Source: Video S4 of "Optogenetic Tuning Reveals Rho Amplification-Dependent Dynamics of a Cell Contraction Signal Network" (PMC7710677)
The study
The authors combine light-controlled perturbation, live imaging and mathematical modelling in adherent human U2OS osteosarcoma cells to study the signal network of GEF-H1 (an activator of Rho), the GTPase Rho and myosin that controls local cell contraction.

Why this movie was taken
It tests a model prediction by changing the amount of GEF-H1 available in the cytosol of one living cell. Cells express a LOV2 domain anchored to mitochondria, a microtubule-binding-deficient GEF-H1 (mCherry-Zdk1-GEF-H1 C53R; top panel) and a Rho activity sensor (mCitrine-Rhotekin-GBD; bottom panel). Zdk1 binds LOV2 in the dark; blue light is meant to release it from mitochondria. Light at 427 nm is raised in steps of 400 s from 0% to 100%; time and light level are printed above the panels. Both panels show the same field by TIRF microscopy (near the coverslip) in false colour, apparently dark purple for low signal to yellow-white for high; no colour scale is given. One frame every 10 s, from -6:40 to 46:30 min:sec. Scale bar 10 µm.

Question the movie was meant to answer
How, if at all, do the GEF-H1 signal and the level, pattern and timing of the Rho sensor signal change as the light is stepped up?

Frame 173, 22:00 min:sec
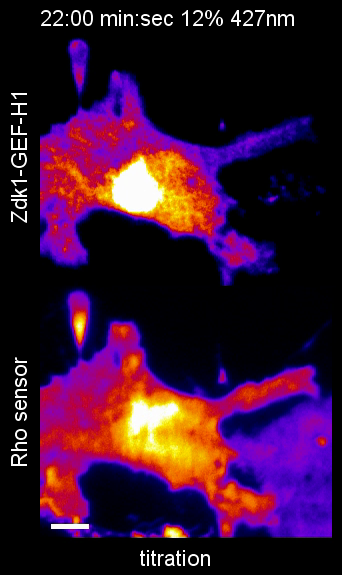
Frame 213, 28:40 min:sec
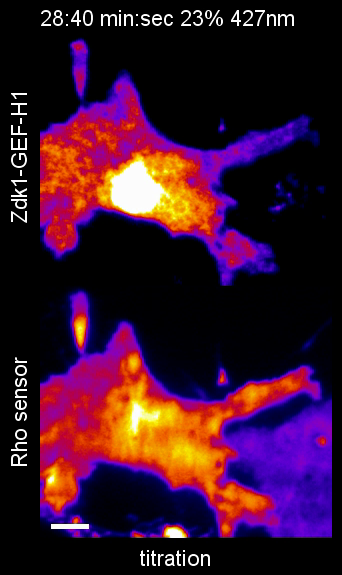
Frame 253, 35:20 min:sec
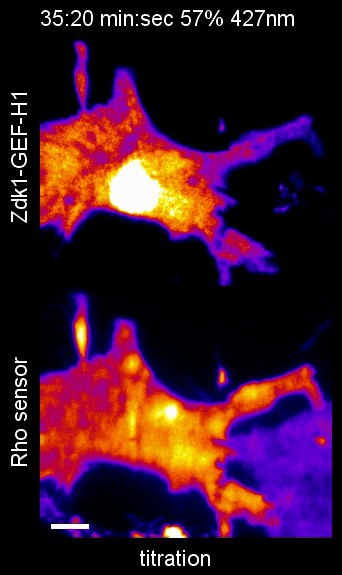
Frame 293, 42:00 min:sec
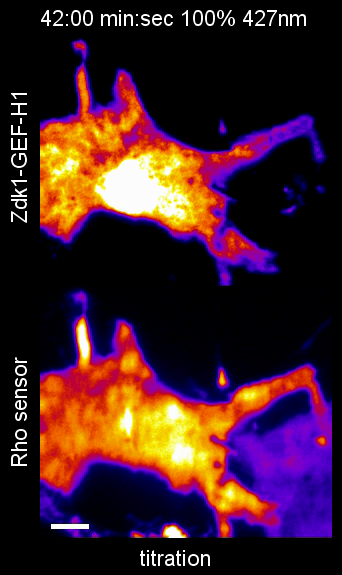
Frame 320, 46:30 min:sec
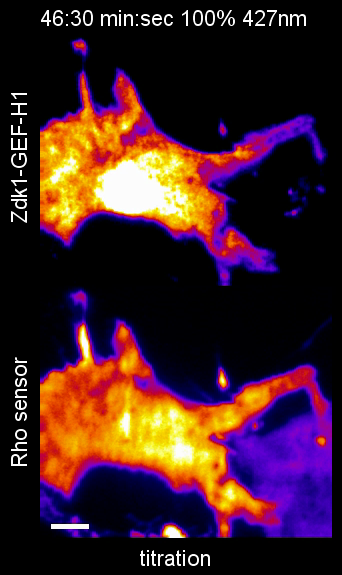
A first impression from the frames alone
The sustained state may hide continued cycling on a raised floor. Seen: after the 34:30 burst the sensor rebuilds from about 37:30, is strong at 41:50-43:20, softens by 44:50 and recovers by 46:30, without returning to the earlier resting level. Extrapolating the earlier 6 min spacing puts a peak near 40:30-41:00, roughly where the strengthening occurs, and the later softening and recovery are also on a minutes scale. Inference: the network may not have crossed into a steady high state. It may still be oscillating with smaller swings, as near the upper boundary of an oscillatory regime. Display saturation would flatten the peaks.

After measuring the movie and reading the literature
Late Rho wobble is cell-wide; cycling unproven
In the one cell filmed, the Rho sensor does rise, dip once and begin to recover at the strongest light, but this happens nearly together across the whole cell and in the GEF-H1 channel, unlike the earlier local bursts, and the film stops too soon to show whether it is a cycle.

What cannot be tested comes first. The 100% light step lasts 6.5 min, about one earlier burst interval. It holds one peak, one trough and an unfinished rise, in one cell. No period can be established, so continued cycling is neither shown nor excluded.

The reader's description is right. Body-mid Rho goes 168, 225, 193, 215 at 36.5, 42, 45.4 and 46.4 min, with limited clipping, and the authors' raw-unit trace in Fig 3D has the same shape.

The late change differs in kind from the earlier bursts. Those were narrow (1.3-1.7 min at the burst site) and staggered by 1-3 min between regions. The late peak is broader, and five of six body regions peak within 41.7-42.2 min. Correlation between the body and the passive arm, foot and lobe is 0.73-0.89 in the last three windows and below 0.65 in all 26 earlier windows. Local variation falls to about 0.02, from 0.06-0.10. Scaling by the passive regions removes the dip at the burst site. I infer that local pulsing has mostly stopped and the whole cell changes together.

Several results count against a simple dismissal. GEF-H1 follows Rho closely late on, but it also did during real pulses (r 0.91), so this does not separate the readings. Rho is at zero lag or 10-20 s ahead of GEF, which disfavours GEF dose as the driver. Body-mid keeps a small dip after scaling, and its Rho/GEF ratio rises during the rebuild. A sensor-only neighbour moves only about 3%, so lamp or focus drift is not the main cause. Late-peak timing fits the old rhythm within one SD in 1 of 6 regions. Figs 2K and S3E show that high expressers are not silent.

One local event remains: at 39.7 min, under 57% light, the burst site gains 9.6% Rho with 1.6% GEF, 5.4 min after the last burst. It may be a last weak pulse.

The published equations, rerun, ring at about 167 s just above the upper boundary and decay fast. In the Video S5 saturating cell local variation about halves, but its late signal is not cell-wide, so the pattern repeats in 0 of 1.

The paper plots the trace and says dynamics are greatly reduced; the passages read do not discuss the wobble. Separating the causes needs a volume marker and a longer record at 100%.

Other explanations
1. Cell-wide, smaller Rho cycling on a raised floor (about 0.2). For: Rho at or slightly ahead of GEF; body swings larger than passive ones; body-mid peak 41.8 against 40.9 predicted (interval SD 1.0) and body-right 41.7 against 42.5. Against: the burst site is 1.6 min late (SD 1.1), and body-low, left and strip are 2.6-4.2 min late; the form is broad and not staggered; no full second cycle. Phase therefore fits within one SD in 1 of 6 regions and neither proves nor excludes it.

2. Damped ringing past the upper boundary (about 0.1). The published equations, rerun at posterior-mode values, ring at about 167 s just above G_T 0.62, decaying to 0.47 per cycle at 0.65 and 0.08 at 0.70. 39.7 to 42.2 min is 2.5 min, but the two events differ in extent. The cell's G_T is unknown. The paper calls the bifurcation subcritical, which does not favour stable small cycles at that boundary.

3. Lamp or focus artefact alone (about 0.1). Against: neighbour and sharpness. A small contribution is possible.

4. Display clipping hiding Rho peaks: not the cause; the authors' raw-unit trace has the same shape.

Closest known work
Nearest: PMC7710677 (source, opened). Same cell and same trace; reports reduced dynamics at high GEF-H1 and models low-amplitude noise. Left over here: the late wobble is cell-wide, and one local bump remains at 39.7 min, both unremarked. PMC11966648 (opened, passages): mathematical follow-up with stable-oscillatory-stable regimes and spiral steady states; no cell data on late cycling in the passages read. PMC9206115 (opened, passages): in immature frog oocytes the RhoGEF Ect2 alone mostly raises Rho activity without waves, in some cases with low-amplitude pulses; different GEF, cell and feedback. PMC10659369: search abstract only.

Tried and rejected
First draft used agreement between channels as refutation of cycling; withdrawn, because real pulses also give Rho-GEF r up to 0.91. First draft also favoured Rho following GEF dose; weakened by the zero or negative lag. Clipping, repeated frames, blur and lamp drift checked. Period spectrum not run: too short. Video S5 colours are uncalibrated, so its values are relative. Saturated GEF regions were not relied on for ratios.

